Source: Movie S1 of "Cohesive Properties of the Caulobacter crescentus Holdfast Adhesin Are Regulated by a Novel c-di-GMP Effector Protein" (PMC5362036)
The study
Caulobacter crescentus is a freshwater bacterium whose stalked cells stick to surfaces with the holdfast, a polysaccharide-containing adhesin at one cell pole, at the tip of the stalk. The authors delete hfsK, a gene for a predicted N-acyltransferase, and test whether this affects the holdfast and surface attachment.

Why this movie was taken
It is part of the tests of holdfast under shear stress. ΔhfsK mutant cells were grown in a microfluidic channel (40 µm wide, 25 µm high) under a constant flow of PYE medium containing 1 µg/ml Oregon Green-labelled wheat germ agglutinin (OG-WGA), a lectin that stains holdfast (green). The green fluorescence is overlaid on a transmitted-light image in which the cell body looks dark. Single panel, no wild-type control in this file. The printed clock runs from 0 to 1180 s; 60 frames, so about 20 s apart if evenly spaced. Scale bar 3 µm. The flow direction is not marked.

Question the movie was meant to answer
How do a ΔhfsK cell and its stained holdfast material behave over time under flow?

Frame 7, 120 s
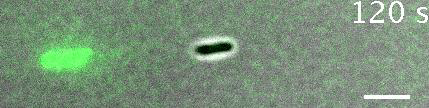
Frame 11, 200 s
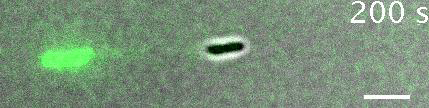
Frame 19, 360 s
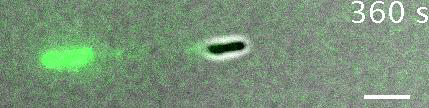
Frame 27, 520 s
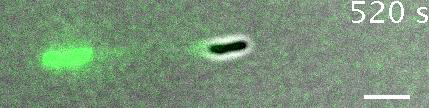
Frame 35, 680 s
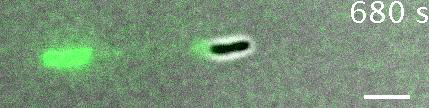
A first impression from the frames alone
The cell leaves one adhesive deposit, stalls, builds a second deposit on the surface, then leaves that one too. Seen: the cell leaves a fixed deposit and stops about 7 µm away by about 140 s. A new stained patch appears at its trailing pole over the next 9 min. The cell then slips off this patch at 700 s and moves on from 860 s. Inference: a holdfast is usually treated as a one-time permanent anchor. A cell that keeps exporting poorly retained polymer could re-anchor repeatedly and travel downstream in steps, leaving a chain of adhesive spots. Alternatively, the polymer was already at the pole and lectin stained it slowly. Visible material follows the stop, so the new patch may result from the pause rather than cause it.

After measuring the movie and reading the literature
Drifting mutant cell builds a second glue spot
In one film, one Caulobacter cell with faulty holdfast drifts about 8 µm away from a glue deposit, stops, has a new glue spot grow at its rear while it stays there, and then leaves that spot too.

A normal Caulobacter cell glues itself down once with its holdfast. This film follows one ΔhfsK cell, whose holdfast is weak. The tests that would settle the mechanism (two-colour pulse label, export block, many cells, wild type) cannot be run on it, so all that follows is 1 of 1 cell and one new deposit.

The cell starts beside a large stained deposit that is already saturated in frame 1, so its maker is unknown. The cell drifts 8.0 µm, stops by 140 s, creeps 0.3 µm until 680 s, jumps 0.87 µm by 700 s, stalls until 860 s and drifts away. A second patch appears at its upstream pole from about 160-200 s and stays in place when the cell jumps and leaves.

What does the patch do when the cell goes? It gains 3.5±0.3 units per 100 s late in the long stall, 3.6±0.75 after the slip, and -1.0±0.8 after departure. The fitted break is 900 s (850-960), near departure at 860-880 s, and a broken line beats a saturating curve. Unclipped pixels agree. This favours continued export by the parked cell, about 70%.

Some measurements go the other way. Growth was faster at first than later. The gap between deposits still brightens slowly with no cell near it, so some slow lectin staining or background change is likely. The patch core keeps rising to about 950 s, and the patch shifts downstream as the halo uncovers it. A search for a second thread was inconclusive.

Whether the new polymer held the cell is untested. The stop precedes visible stain, the halo hides the first minutes, and a thread to the first deposit is present. 'Re-anchors repeatedly' and 'chain of spots' go beyond one new deposit. None of the two other movies shows it: S2 has no fluorescence and its tracked cell has no long stall; S3 shows trails but not their making.

The paper already says that ΔhfsK cells secrete holdfast onto the surface while drifting, citing this movie, and Fig. 2C shows spotted trails. PMC6581867 describes ΔhfsK cells dragged by flow leaving trails, and swarmer cells stepping upstream with a trail along the track. Wild-type holdfast signal builds over about 30 min at a fixed site. What remains is one detailed case of spot growth during a stall, levelling off at departure: a new case of a known kind, of modest interest.

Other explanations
1. Late lectin staining of polymer already present at the stop. For: continuous OG-WGA, faster early rise, slow late rise in the gap. Against: levelling near departure, and the first thread (x 100-124) is flat from about 160 s, though it may be drawn from pre-stained material. About 20% as main cause; a minor share is likely.
2. Pre-made plug at the pole or material dragged from deposit 1. Against: trailing pole no brighter than leading pole in the first drift (7±1, 8±1); the thread does not drain. The halo limits this test. About 8%.
3. Phase halo hiding and uncovering the patch. Real for x>212, but does not explain x 185-212. <3%.
4. Stop caused by a taut thread to deposit 1, by pili, or by a surface defect, with the spot only a consequence. Untested; the stop precedes visible stain. About 50-55% for the cause of the stop.
5. Drift, bleaching or spliced frames: shift ≤2 px, steady background, all consecutive frames differ. Rejected. Text S1 says movies were bleach-corrected 'if necessary', so slow slopes carry some doubt.

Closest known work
Nearest: PMC6581867 (opened): ΔhfsK cells with tunable c-di-GMP are dragged by flow leaving stained trails, and newborn swarmer cells move upstream by pili in repeated ≤500 nm steps (56 cells) with a WGA trail matching the track. Same: repeated weak holding and displacement with holdfast left behind. Differs: upstream and pilus-driven; no spot growth during a stall in the passages read.
PMC5362036 (source, passages opened): drifting ΔhfsK cells secrete trails; no stop-and-deposit kinetics found.
PMC3689610 (opened): wild-type holdfast WGA signal grows with cell age for about 30 min at a fixed site.
PMC8449245 (passages): H. baltica ΔhfsH threads; C. crescentus ΔhfsK holdfast spread on glass.
PMC6707917 (passages): hfa anchor mutants shed holdfast.
PMC6372794 (passages): hfaE mutant coats slides with shed holdfast.
Left as new: one cell in which a separate spot grows during a stall and levels off around departure.

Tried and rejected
Constant export rate for the whole stall: came out against (faster at first). Mass balance with a second thread after departure: same-region signal rose from about 0 to about 105, but untouched columns gave 89, so not secure. Window x 185-235: halo uncovering contaminates it, though it also breaks near departure. Bead spacing in S3 as evidence of pauses: about 1 µm, codec blocks, no cell seen making it. Third deposit at the 1020-1040 s pause: none seen. Deposit 1 growth: saturated, not usable.

